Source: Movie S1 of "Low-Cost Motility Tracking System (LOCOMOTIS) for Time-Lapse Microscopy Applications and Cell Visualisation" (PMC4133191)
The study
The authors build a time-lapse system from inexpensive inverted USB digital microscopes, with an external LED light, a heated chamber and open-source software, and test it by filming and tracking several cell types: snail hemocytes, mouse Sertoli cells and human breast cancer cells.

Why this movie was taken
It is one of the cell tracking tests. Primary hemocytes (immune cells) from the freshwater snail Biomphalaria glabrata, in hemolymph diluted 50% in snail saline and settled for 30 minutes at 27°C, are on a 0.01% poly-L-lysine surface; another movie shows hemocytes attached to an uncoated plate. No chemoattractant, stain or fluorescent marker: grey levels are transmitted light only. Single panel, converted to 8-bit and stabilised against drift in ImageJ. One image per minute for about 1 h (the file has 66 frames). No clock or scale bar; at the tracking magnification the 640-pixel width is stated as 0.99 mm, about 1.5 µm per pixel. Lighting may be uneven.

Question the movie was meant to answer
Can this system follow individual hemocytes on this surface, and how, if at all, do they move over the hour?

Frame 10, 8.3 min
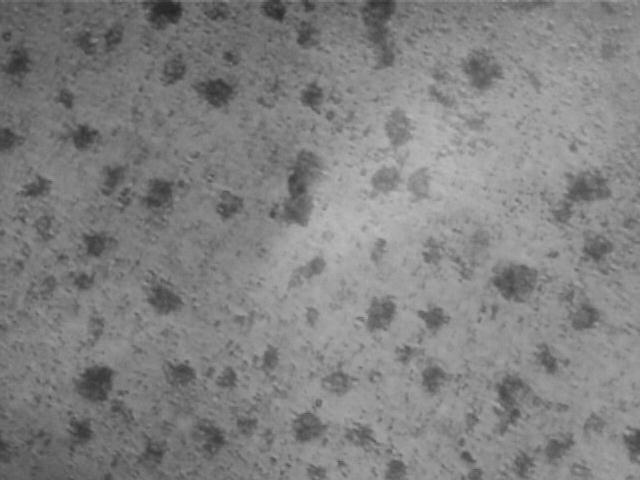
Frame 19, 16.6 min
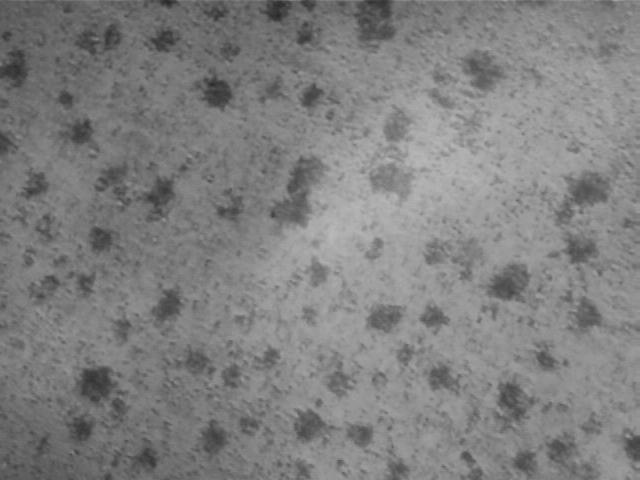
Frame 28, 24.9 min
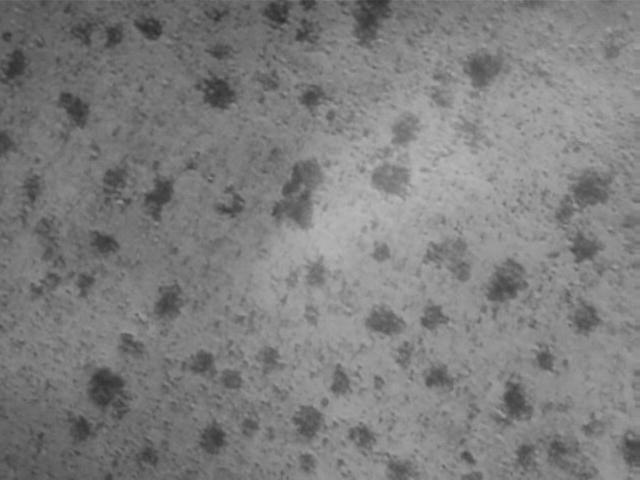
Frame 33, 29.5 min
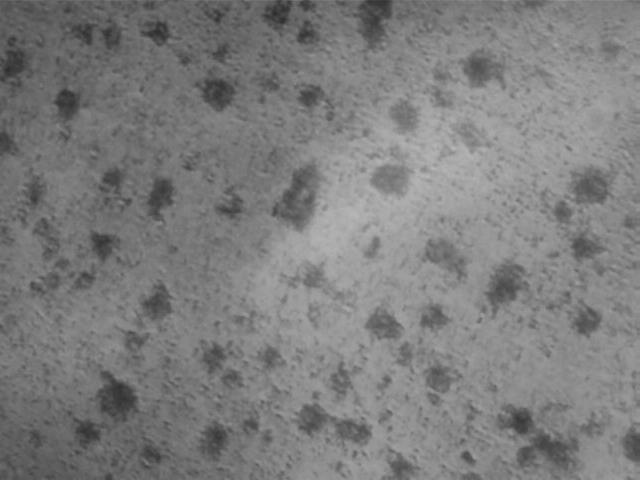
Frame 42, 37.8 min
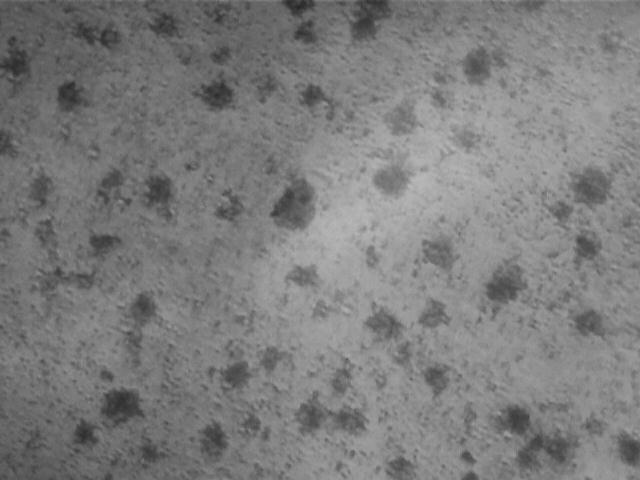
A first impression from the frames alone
Two separate sites make contacts in the same one-minute step, with local rearrangement of specks. Seen: a dark body in the lower right jumps about 50 µm into a chain. A small body above it disappears, a bridge appears in the lower-centre pair, and specks change near both sites while most others do not. Inference: the shared timing points to one cause acting at two places, either a local fluid disturbance or release of a strand under tension. If so, some of the later aggregation was started passively. The speed is well outside normal crawling.

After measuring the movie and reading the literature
Two snail immune-cell clumps jump at once
In one minute of a snail blood-cell movie, two neighbouring clumps are suddenly displaced while a new contact appears at a second site about 300 µm away, and one more clump jumps 26 minutes later; these are probably pushes or pulls rather than crawling, but what caused them was not seen.

The cause was not observed, and the test that could have separated the explanations failed: specks lose their identity in the step, so their directions cannot be mapped reliably.

What is seen is solid. Between frames 28 and 29 a dark clump at the lower right is displaced about 50 µm and joins a chain, and the smaller clump above it leaves its place. At the lower centre, in the same step, a small clump disappears and a bridge appears between two larger ones. The bridge gains nearly twice the lost darkness, so calling it the same body is an inference.

A search made without choosing sites found 3 bodies in the whole movie that stood still and then suddenly left. Two belong to 28->29 and one to 54->55; the other 59 steps have none. The event is therefore rare, paired in time, and not unique. Frame shift and a missed interval do not explain it.

The debris evidence is mixed. In regions chosen after seeing the map, specks at both sites and between them change more at this step than at any other. A blind scan ranks the step only fourth of 65. I therefore no longer claim a continuous strip joining the sites.

The best reading remains passive displacement, about 0.7. The jump is over tenfold the fastest tracked value for this condition, near 4 µm/min, though those values average over tracks and cannot exclude one fast step. Directions differ, and the far field is quiet, so a single uniform flow is excluded. A drifting or swimming object is my first choice, about 0.35, on weak evidence: transient objects occur in frames 51 and 55, but none at 28-29. Strand release, about 0.25, and fast active pulling, about 0.2, remain open.

Other movies help little. The only other hemocyte movie has 4 single vanishings in 55 steps and never two together, but its cells and specks move constantly.

The contact at the lower centre persisted and the pair later closed up slowly, so passive delivery may have been followed by active compaction; that is inference from one pair. The paper's text, Figs 3 and 9 and Figure S4 report only tracks and mean velocities. The nearest contractile analogue, platelets on fibrin, shortens fibres at about 0.2 µm/min. The practical lesson is modest: in this assay a few displacements may not be crawling.

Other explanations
1. Release of a strand under tension: about 0.25. For: a thin link within the lower-centre pair exists beforehand (frames 24-25); material ends on the chain and the pair; the 54->55 body ends spread and stringy. Against: no strand joining the two sites is resolved; specks by the pair move about (-8,-8), not toward the bridge.
2. Fast active pulling or crawling by the cells: about 0.2. For: the path within the minute is unseen, specks could be dragged by cells, and the blind scan shows comparable speck change at steps 3 and 45. The later slow closing of the pair (frames 29-50) looks active. Against: a jump over tenfold above the tracked maximum, in two bodies at once. The first reader's refuting observation (cells extending within the minute) cannot be made at this rate.
3. Local eddy or bump: about 0.1. Uniform flow over the field is excluded: directions differ and the far field is unchanged.
4. Other or independent causes coinciding: about 0.08.
5. Stabiliser, dropped-frame or codec artefact: about 0.02.

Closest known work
PMC4133191 (opened), nearest: same movie; mean 2.21 µm/min on poly-L-lysine; no jumps described. It cites 5.13 µm/min from Boehmler 1996 (not opened). What is left: three abrupt body displacements in two steps of this movie.
PMC9493456 (passages opened): same group, cells and method; mean velocity only in the passages read; no displacement events.
PMC5668372 (passages opened): platelets pull fibrin and cluster, the nearest contractile analogue; fibre shortening 0.003 µm/s, about 0.2 µm/min, far slower than here and in mammalian clots. It does not address sudden recoil.
PMC6662715, PMC12422584, PMC8467718 (search abstracts only): active particles rearranging passive beads; a motile microbe in B. glabrata; a liliate-type ciliate parasite of slugs. They make a carrier plausible, no more.

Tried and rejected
One continuous disturbed corridor as proof of a common cause: withdrawn; the region was drawn afterwards and the blind scan ranks step 28 fourth of 65.
Speck vector map, convergence against sweep: failed (32 moved matches against 6 in control, inconsistent).
Passing object at 28-29: none found.
Global jolt or missed interval, and uniform flow: rejected.
Upper-right changes at frames 26-30 as the same path: not demonstrable. Frame 61: broad faint shading only.
45->46 as a third event: large speck change (blind rank 3) but no body flagged, so not counted.

